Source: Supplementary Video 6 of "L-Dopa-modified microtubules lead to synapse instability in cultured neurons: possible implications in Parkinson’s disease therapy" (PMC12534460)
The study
L-Dopa, the main Parkinson's disease drug, resembles tyrosine and can be added to the end of α-tubulin by the enzyme TTL. The authors treat cultured mouse hippocampal neurons with L-Dopa and examine microtubules, dendritic spines and synapses.

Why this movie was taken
It is the "after" half of a before/after pair (Video 5 is before), made to follow individual spines. It shows a dendritic segment of a wild-type neuron, 18 days in vitro, after 1 h with L-Dopa (0.4 mM in the figure legend; the live-imaging methods say 4 mM). LifeAct-RFP (magenta, upper panel) labels actin, enriched in spines; EB3-YFP (green in the upper panel, gray alone in the lower panel) binds the plus ends of growing microtubules. Spinning-disk confocal, maximum projection of 4 planes, one frame every 5 s for about 5 min; clock in min:s. Scale bar 5 µm. Any arrows are the authors' marks.

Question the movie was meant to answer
After L-Dopa, how do growing microtubule ends behave in the dendrite and relative to its spines, and what do the spines do?

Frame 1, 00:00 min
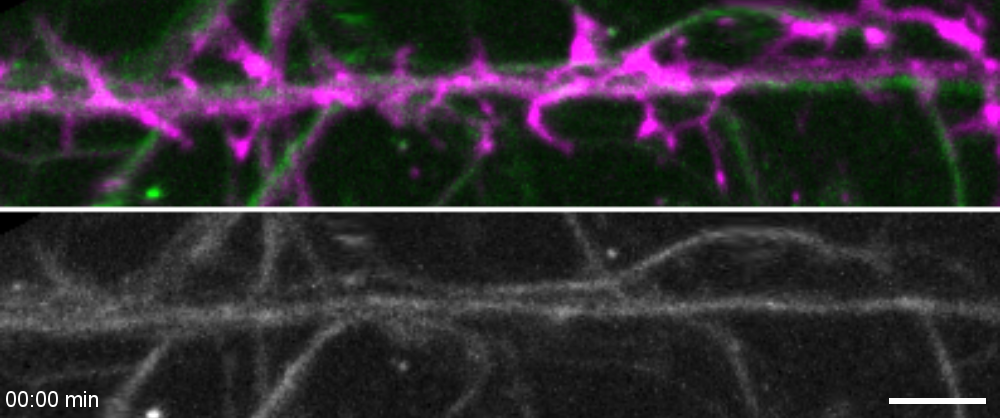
This dendrite of a mouse hippocampal neuron carries signals along a microtubule-filled shaft and receives most of its excitatory input on actin-rich spines. LifeAct-RFP is concentrated in short protrusions along the shaft, some stubby, some with a broad head, and some long and bent like filopodia, so the segment is still well supplied with spine-like actin structures after an hour of L-Dopa. Thin processes richer in EB3 than in LifeAct cross or meet the shaft; they are probably axons or fine branches.

In other work, EB3 gathers on the GTP-tubulin cap of a growing plus end, forming a comet that disperses when growth stops, and some microtubules briefly enter spines, more often after synaptic NMDA receptor activation (PMC3214068). TTL normally restores tyrosine to the α-tubulin tail, and CAP-Gly proteins such as CLIP-170 read that residue. L-Dopa in its place could alter plus-end partners or detyrosination cycling, and so growth and spine entry.

Here EB3-YFP runs mostly as a continuous signal along shaft and neurites, with few distinct comets. In the companion movie taken before L-Dopa, the same shaft carries several bright comets at a time, so growing ends look scarcer now, although this single frame cannot show growth or say that the drug is the reason. I see no clear comet inside a spine.

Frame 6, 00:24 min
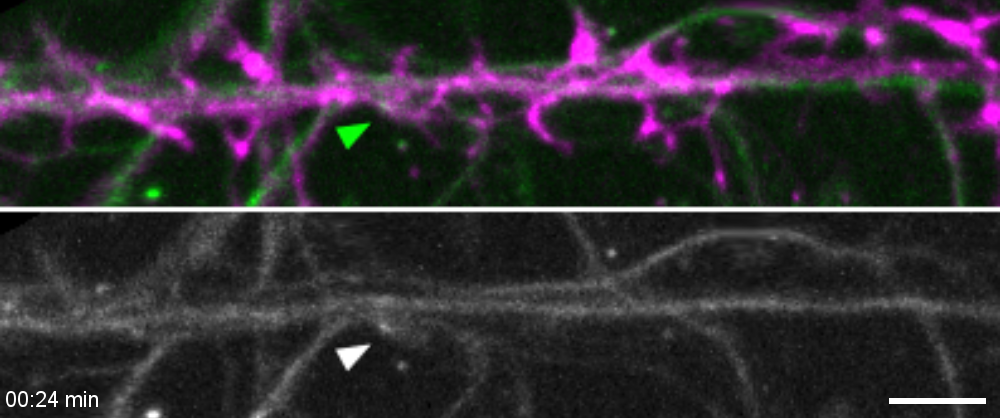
A growing microtubule end has probably reached the edge of the shaft. At 00:24 a short, compact EB3 streak appears at the authors' arrowhead, where the shaft meets a weakly LifeAct-labelled protrusion. It was not distinct there in the preceding frames, so an end may be polymerising toward the protrusion's base. With a single appearance, I can't yet tell entry from passing along the shaft's side.

Growth is clearer away from the shaft. In the diagonal neurite below the dendrite, an EB3 spot moves about 1 µm away from it between 00:14 and 00:19, then about 0.6 µm more by 00:24, roughly 0.1–0.2 µm/s. That lies near the 0.2 µm/s reported for comets in dendrites of similar age (PMC10977028). A slower spot moves about 0.7 µm from 00:14 to 00:24 where a thick neurite joins the dendrite. Some microtubules are therefore still growing after L-Dopa.

Most spines keep their shape and position, as expected for established spines over 24 s. One thin protrusion beyond the marked site shifts slightly and its tip loses LifeAct signal, consistent with local actin turnover or tip movement out of focus.

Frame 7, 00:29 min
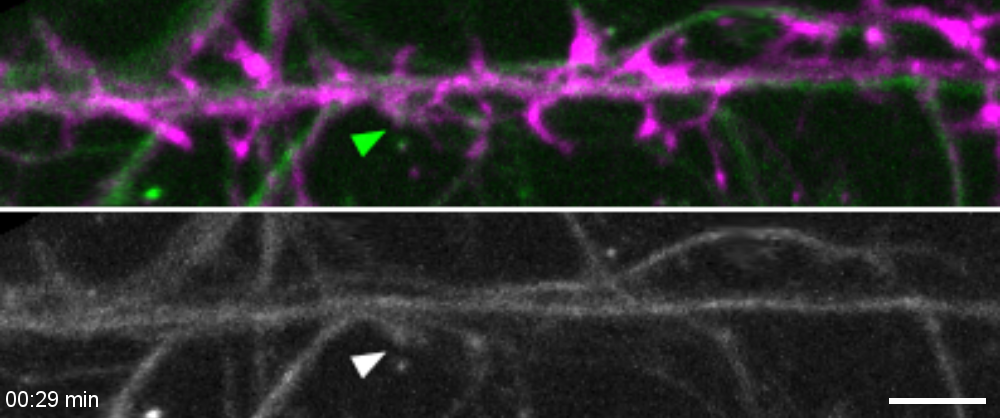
The microtubule end at the marked site seems to keep growing, now away from the shaft and into the weakly LifeAct-labelled protrusion. The compact EB3 streak seen at 00:24 is gone from its earlier place, and a fainter, more drawn-out signal lies slightly further out, where the authors have moved their arrowhead by about 0.8 µm. If this is the same end, it advanced at roughly 0.15–0.2 µm/s, similar to the neurite comet. That favours entry over passage along the shaft's edge, although the protrusion could be a thin branch or crossing process rather than a spine.

The EB3 signal may be fainter because the GTP-tubulin cap is shortening as growth slows, or because the end is leaving the focal planes; the nearby shaft is also slightly dimmer, so I can't call a pause or catastrophe.

The protrusion shows no clear actin gain or enlargement, and the brighter spines hold their shape, so no spine response accompanies this advance yet.

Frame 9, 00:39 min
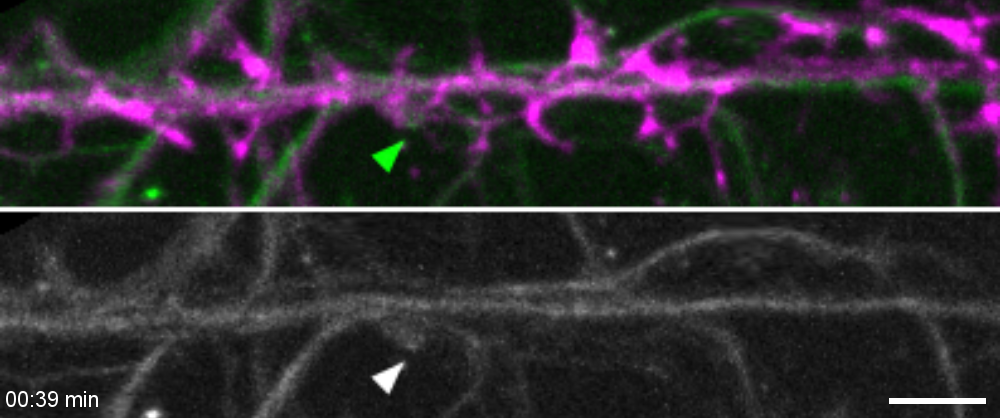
The microtubule end at the marked site has probably reached deeper into the protrusion rather than undergoing catastrophe after its dimming at 00:29. EB3 is still diffuse at 00:34, but by 00:39 it gathers again as a faint patch near the protrusion's outer edge, overlapping weak LifeAct. That end-on position favours a spine-like compartment over a crossing neurite. If the patch is the same end, it advanced about 0.8 µm in 10 s, roughly 0.08 µm/s. The patch is blurred enough, however, that soluble EB3 filling the protrusion could contribute.

Elsewhere, growth can be followed. The spot where the thick neurite joins the dendrite brightens at 00:34 and by 00:39 has covered about 2.3 µm since 00:14, near 0.09 µm/s, so this is one sustained growth episode. In a thin neurite above the dendrite, a compact comet appears at 00:34 and starts moving away from the shaft. Other spots seen at 00:34, including one in the curved neurite, are lost or faint by 00:39 and give no track. The shaft itself shows no comparably clear comet.

LifeAct in the marked protrusion looks slightly fuller, but no more than frame-to-frame variation. The bright spines remain stable, so actin shows no clear response to the possible entry.

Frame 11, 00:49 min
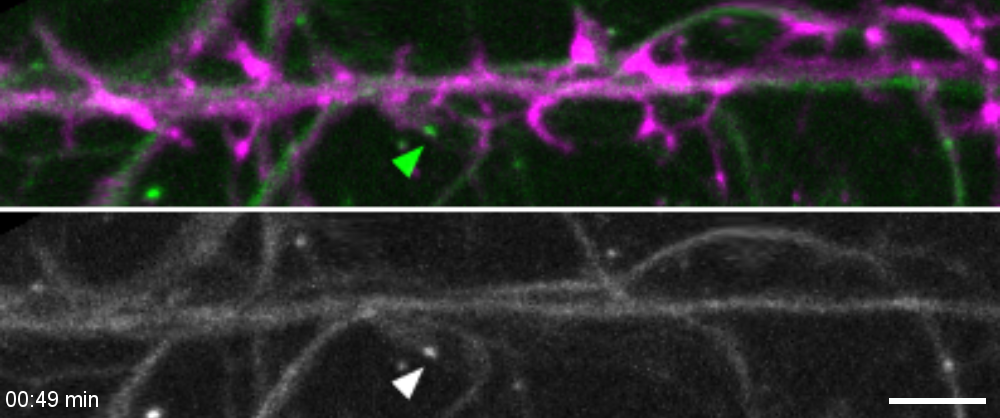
A growing microtubule end has probably reached the outer margin of the marked protrusion. EB3 stays diffuse there at 00:44, then forms a compact, bright spot at 00:49, about 1 µm beyond the 00:39 patch. If this is the same end, growth averaged about 0.1 µm/s, pausing until 00:44 and then moving faster, and the sharper spot could mean a larger GTP-tubulin cap or a return to focus. It lies at the edge of the clear LifeAct outline, in line with the thin LifeAct-labelled extension seen there at 00:19–00:24. That fits entry into this extension, although a crossing axon is not excluded. The fainter spot beside it has been in the same place since 00:00 and was only covered by the arrowhead, so it is probably an EB3 aggregate.

Above the dendrite, the comet that appeared at 00:34 has moved about 1.3 µm away from the shaft by 00:49, a steady 0.09 µm/s. Some plus ends are still growing after L-Dopa.

The marked protrusion neither enlarges nor gains LifeAct. One elongated protrusion farther along the dendrite loses LifeAct toward its tip, probably through local actin turnover or tip movement, with no visible EB3 entry.

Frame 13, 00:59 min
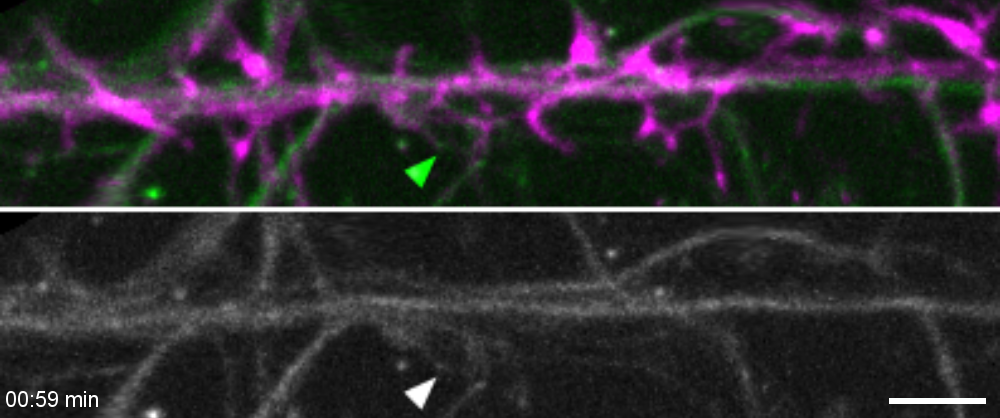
The marked end has probably slowed, or is losing its GTP-tubulin cap. The compact EB3 spot of 00:49 is gone by 00:54, leaving a faint streak that runs from the protrusion outward, and by 00:59 only a weak speck lies near the authors' arrowhead. If this is still the same end, it advanced about 0.9 µm in 10 s, but loss of focus would look similar. Streak and speck lie along the thin LifeAct-labelled extension of the protrusion, so the end has probably grown from the shaft through the protrusion into this filopodium-like extension, about 3.5 µm since 00:24. A crossing axon in the same line would look alike but is now less likely.

The neighbouring EB3 aggregate stays put.

Active growth is clearer elsewhere. A comet overlapping the broad LifeAct-rich protrusion runs about 1.0 µm parallel to the shaft between 00:54 and 00:59 (0.2 µm/s), possibly in a crossing neurite. Another moves 0.7 µm away from the dendrite by 00:54, then disappears.

Most spines keep their shape, with no clear actin response.

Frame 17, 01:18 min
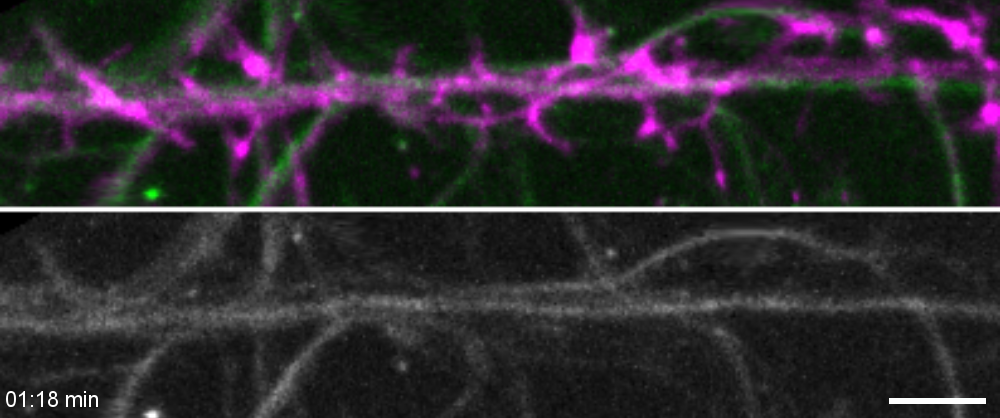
The microtubule end at the marked site has probably stopped growing, lost its GTP-tubulin cap or left focus. The weak EB3 speck sits at the tip of the thin LifeAct-labelled extension at 01:03, fades without advancing, and the authors drop their arrowhead by 01:18. Shrinkage itself is invisible to EB3, so catastrophe is a guess.

LifeAct in that extension becomes brighter at 01:03, while the speck is at its tip, stays clear to 01:13 and dims at 01:18. Actin may therefore have filled the extension briefly around the microtubule's arrival, but tilting or ordinary filopodial turnover could look the same, and one dim frame does not show retraction. A small LifeAct spot beyond it at 01:18 lies where the arrowhead had covered the dendrite's surroundings and was already there at 00:00.

The neighbouring EB3 spot still has not moved, which strengthens the aggregate reading. Another appears above the dendrite at 01:13 and shifts about 0.4 µm away by 01:18, slow for a comet. On the diagonal process that crosses the shaft, a thin LifeAct-rich side branch becomes distinct by 01:13. The broad-headed spines remain stable.

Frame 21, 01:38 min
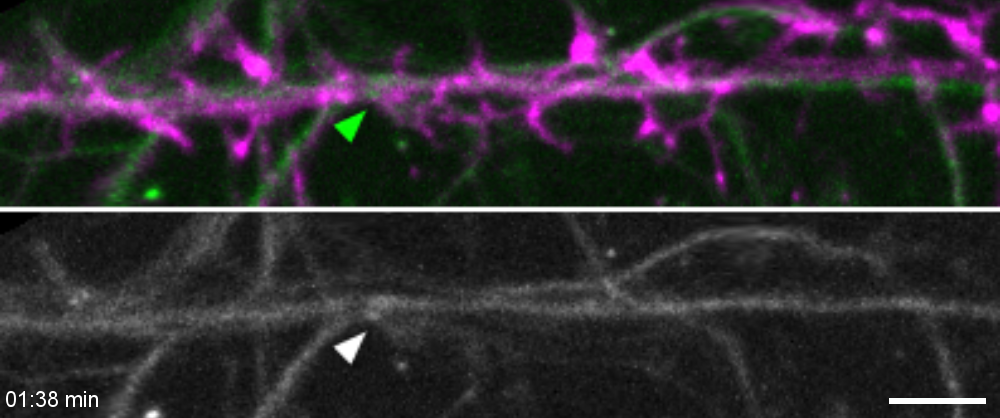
A second growing microtubule end has probably arrived at the mouth of the same weakly LifeAct-labelled protrusion. Until 01:33 that protrusion holds only diffuse EB3, with no comet, so soluble EB3 probably fills it and may explain the blurred patches of the first visit, though not its compact spot at 00:49. At 01:38 EB3 sharpens at its base, where the authors' arrowhead returns, close to the 00:24 site. Repeated arrivals would suggest a local track or capture site, but one frame can't show entry.

Elsewhere, the spot above the dendrite barely moves until 01:23, then shifts about 0.8 µm away by 01:28 and reaches the edge of the field, which could be a pause followed by growth. An EB3 spot appears at 01:33 where the diagonal process meets the shaft and moves about 0.6 µm toward the shaft by 01:38, with a second spot beside it.

That process steadily loses LifeAct over the shaft while its outer tip brightens, and its thin side branch on the other arm persists. Actin turnover, a shift of actin along the process or tilting could cause this; the dimming begins before the EB3 spots are clear. The broad-headed spines stay stable.

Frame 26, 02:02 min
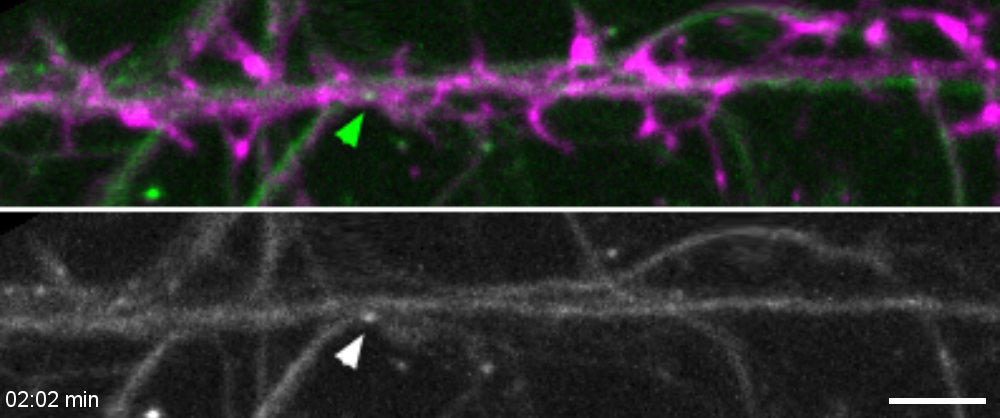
A growing microtubule end probably pushed briefly into the marked protrusion, and another now approaches its mouth. The EB3 comet seen at its base at 01:38 advances about 0.8 µm outward by 01:43 (roughly 0.16 µm/s), then disperses into a diffuse patch by 01:48, so growth stopped or the end left focus. At 01:53 a new EB3 spot appears within the shaft, reaches the shaft edge by 01:58, and sits near the protrusion's base at 02:02. If it is one end, it slowed from about 0.3 to 0.1 µm/s there. These returns favour a shared microtubule track or local capture, perhaps through actin, but the second entry isn't shown.

LifeAct at the marked protrusion's base rises by about 15% at 01:43, in the frame of the brief push, and stays mostly higher through 02:02 while the shaft does not gain. A lasting local actin gain is possible, but a change in tilt would look alike and one coincidence does not show cause. The diagonal process reverses its earlier change: LifeAct leaves its outer tip and concentrates near the shaft by 01:58. A thin protrusion beside a neighbouring neurite also fades, so filopodium-like actin is remodelling while the broad-headed spines stay stable.

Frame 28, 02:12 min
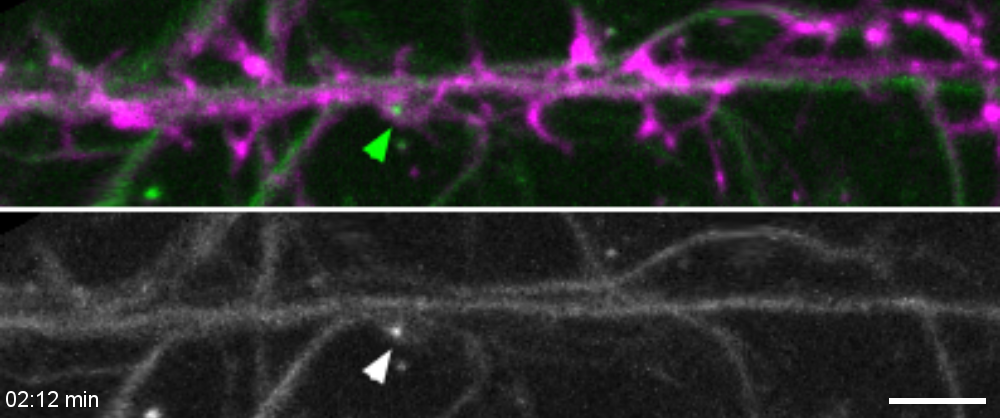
The microtubule end at the mouth of the marked protrusion keeps growing and now enters it, the clearest entry so far. Its EB3 comet stays compact in all three frames and brightens by 02:12. It advances about 0.7 µm by 02:07 and 0.9 µm by 02:12 (roughly 0.14, then 0.17 µm/s), so the slowing I suggested at the shaft edge was at most brief. A sustained, bright comet implies an intact GTP-tubulin cap, and it stands out from the diffuse EB3 that made earlier entries ambiguous.

A further pass over a similar route strengthens the case for a shared track or local capture, though I can't tell whether one microtubule is regrowing or several are arriving.

LifeAct gathers more compactly around the comet by 02:12 as the protrusion's thin outer extension fades. This may be actin rearrangement, but a single frame doesn't link it to the microtubule. The nearby EB3 aggregate stays put, another motionless spot in the curved neurite disappears, and broad-headed spines remain stable.

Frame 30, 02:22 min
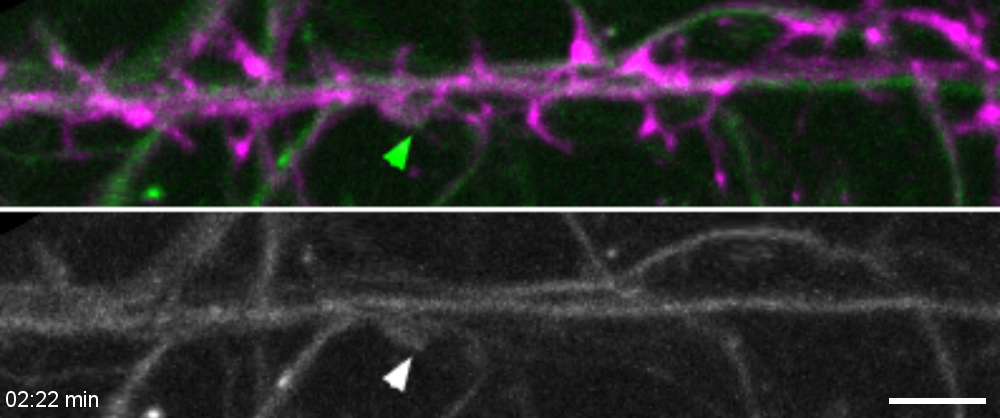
The microtubule end in the marked protrusion has probably stopped growing or left focus just after its clearest entry. Its compact EB3 comet is gone by 02:17, leaving diffuse EB3. The protrusion is a broad, blunt bulge by 02:22, with EB3 slightly stronger near its outer margin. The authors' arrowhead moves about 1.2 µm outward, but I see no distinct comet there, so soluble EB3 filling the compartment explains the signal equally well.

LifeAct also spreads through the bulge rather than staying compact, which weakens my suggestion that actin had condensed around the comet. Because both labels outline it more fully, the protrusion may have swollen or tilted into focus, with no specific actin gain.

Growth continues elsewhere. Above the dendrite, a comet moves away by about 0.8 µm, then 0.5 µm and dims, suggesting slowing. EB3 spots appear briefly in two thin neurites without yielding tracks. The broad-headed spines remain stable.

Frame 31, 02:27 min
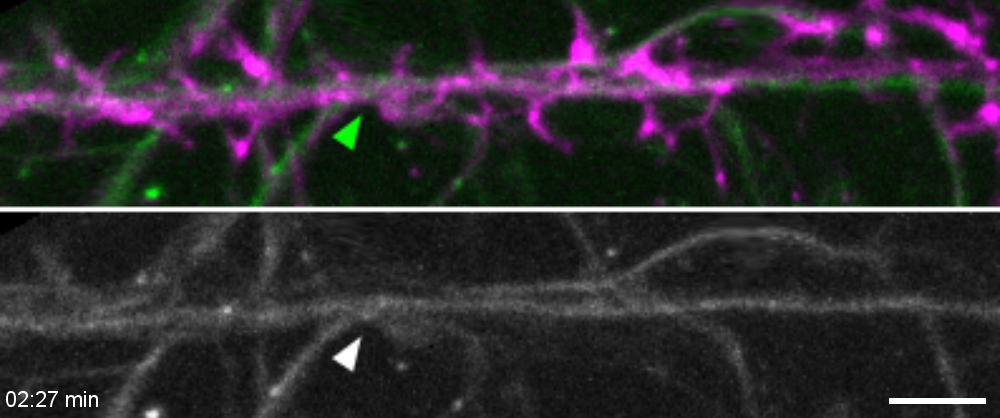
Another microtubule end has probably arrived at the mouth of the marked protrusion, just as EB3 inside it weakens. A short, blurred EB3 streak lies at the shaft edge by 02:27, where the authors move their arrowhead back to the base. This would be a further visit, in keeping with a shared track or local capture, but it is only one frame, and a neurite also joins or crosses the shaft here.

The outer bulge of 02:22 fades in both labels, with LifeAct again fuller near the base. A reversal this quick fits tilting or brief shape change better than lasting swelling. An EB3 spot just beyond the protrusion lies where the arrowhead had been, so it is probably the old aggregate.

Growth is clearer nearby: one comet in the shaft sharpens and moves about 0.6 µm toward the marked site, and another in the diagonal neurite moves a similar distance away from the dendrite (both about 0.12 µm/s). The comet above the dendrite has nearly stalled. The broad-headed spines remain stable.

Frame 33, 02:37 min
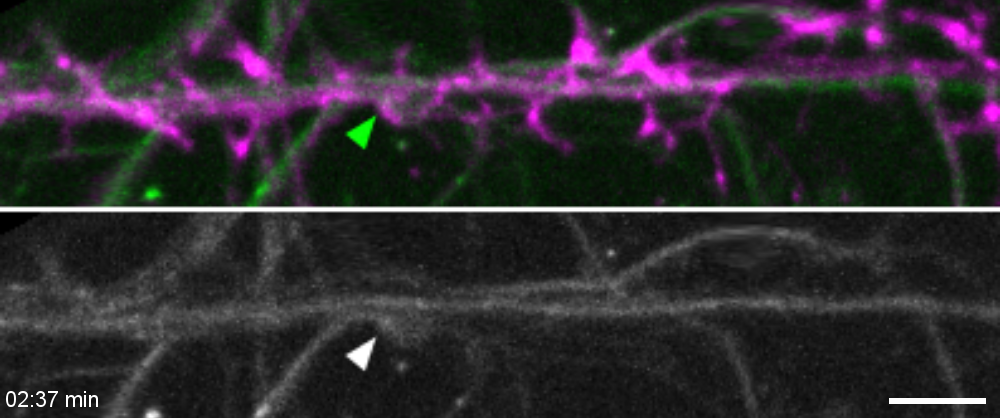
The microtubule end at the mouth of the marked protrusion keeps growing and has probably entered it. Its EB3 signal sharpens at the base by 02:32, after advancing only about 0.3 µm, then lies roughly 0.7 µm farther along the protrusion's inner edge by 02:37, fainter and drawn out. This progression favours entry over growth in the neighbouring neurite, and repeats a similar route, although diffuse EB3 in the protrusion still blurs the end's position.

Other ends show uneven growth. The diagonal-neurite comet continues away from the dendrite at about 0.09, then 0.17 µm/s, whereas the shaft comet is almost gone by 02:32, before reaching the marked site. The comet above the dendrite, which I called nearly stalled, moves another 0.8 µm by 02:32 before fading, so it had only paused.

LifeAct spreads again along the diagonal process across the shaft and toward its outer tip, probably through actin reassembly or tilting. The marked protrusion shows no clear actin gain, and the broad-headed spines stay stable.

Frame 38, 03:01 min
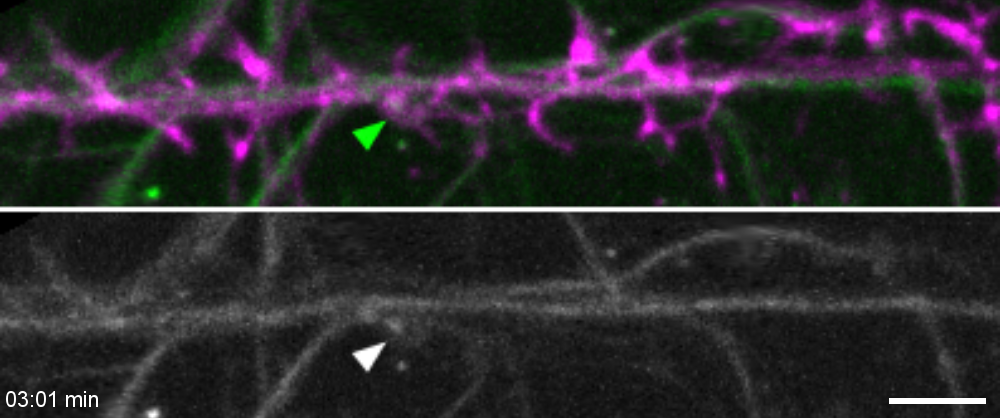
At least two successive microtubule visits to the marked protrusion now look likely. The end that entered by 02:37 keeps growing: its EB3 sharpens into a compact spot inside by 02:42, about 0.6 µm farther along (roughly 0.13 µm/s), so the dimming was not loss of its cap. It disperses by 02:47, suggesting growth stopped or the end left focus. Another streak forms at the base by 02:52, sharpens at 02:57, then advances about 0.9 µm into the protrusion by 03:01. A fainter EB3 patch remains behind it at the shaft edge, possibly a following end. Visits this frequent strengthen the case for a shared track or local capture.

LifeAct spreads into a curved lobe at 02:47 and is rounder around the EB3 spot at 03:01, as at 02:12. The repeat revives a possible actin link, though shape change could explain it.

The diagonal process again loses LifeAct between shaft and tip, while a thin actin strand becomes clearer between two neighbouring protrusions. Broad-headed spines stay stable.

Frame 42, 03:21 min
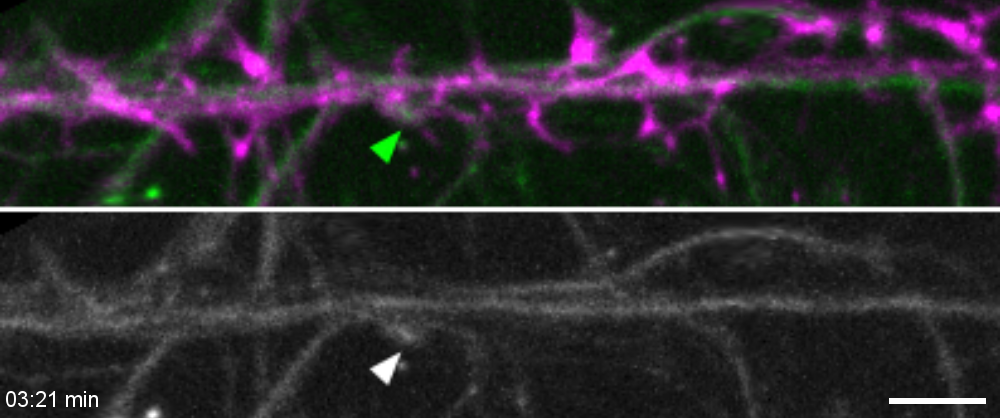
The faint EB3 patch left at the shaft edge at 03:01 was probably a following microtubule end, which now enters the marked protrusion in turn. By 03:06 a sharp comet lies about 0.7 µm ahead of that patch and behind the leading end's last position, where EB3 has dispersed. EB3 does not normally follow a shrinking end, so this is unlikely to be the leader backing up. The new end slows to roughly 0.07 µm/s through 03:11 and 03:16, then moves at about 0.18 µm/s by 03:21. There EB3 forms a streak over 1 µm long, suggesting a longer GTP-tubulin cap or two closely spaced ends.

Successive ends on nearly one path further support a shared track or local capture. LifeAct stays concentrated near the protrusion's base without a clear gain around the advancing end, weakening the actin link I revived.

In the thick neurite above the dendrite, another end grows steadily away from the shaft, about 1.5 µm from 03:06 to 03:21 (0.1 µm/s), while the shaft itself stays almost free of comets. The diagonal process refills with LifeAct between shaft and tip, with no comparable EB3 entry. The broad-headed spines remain stable.

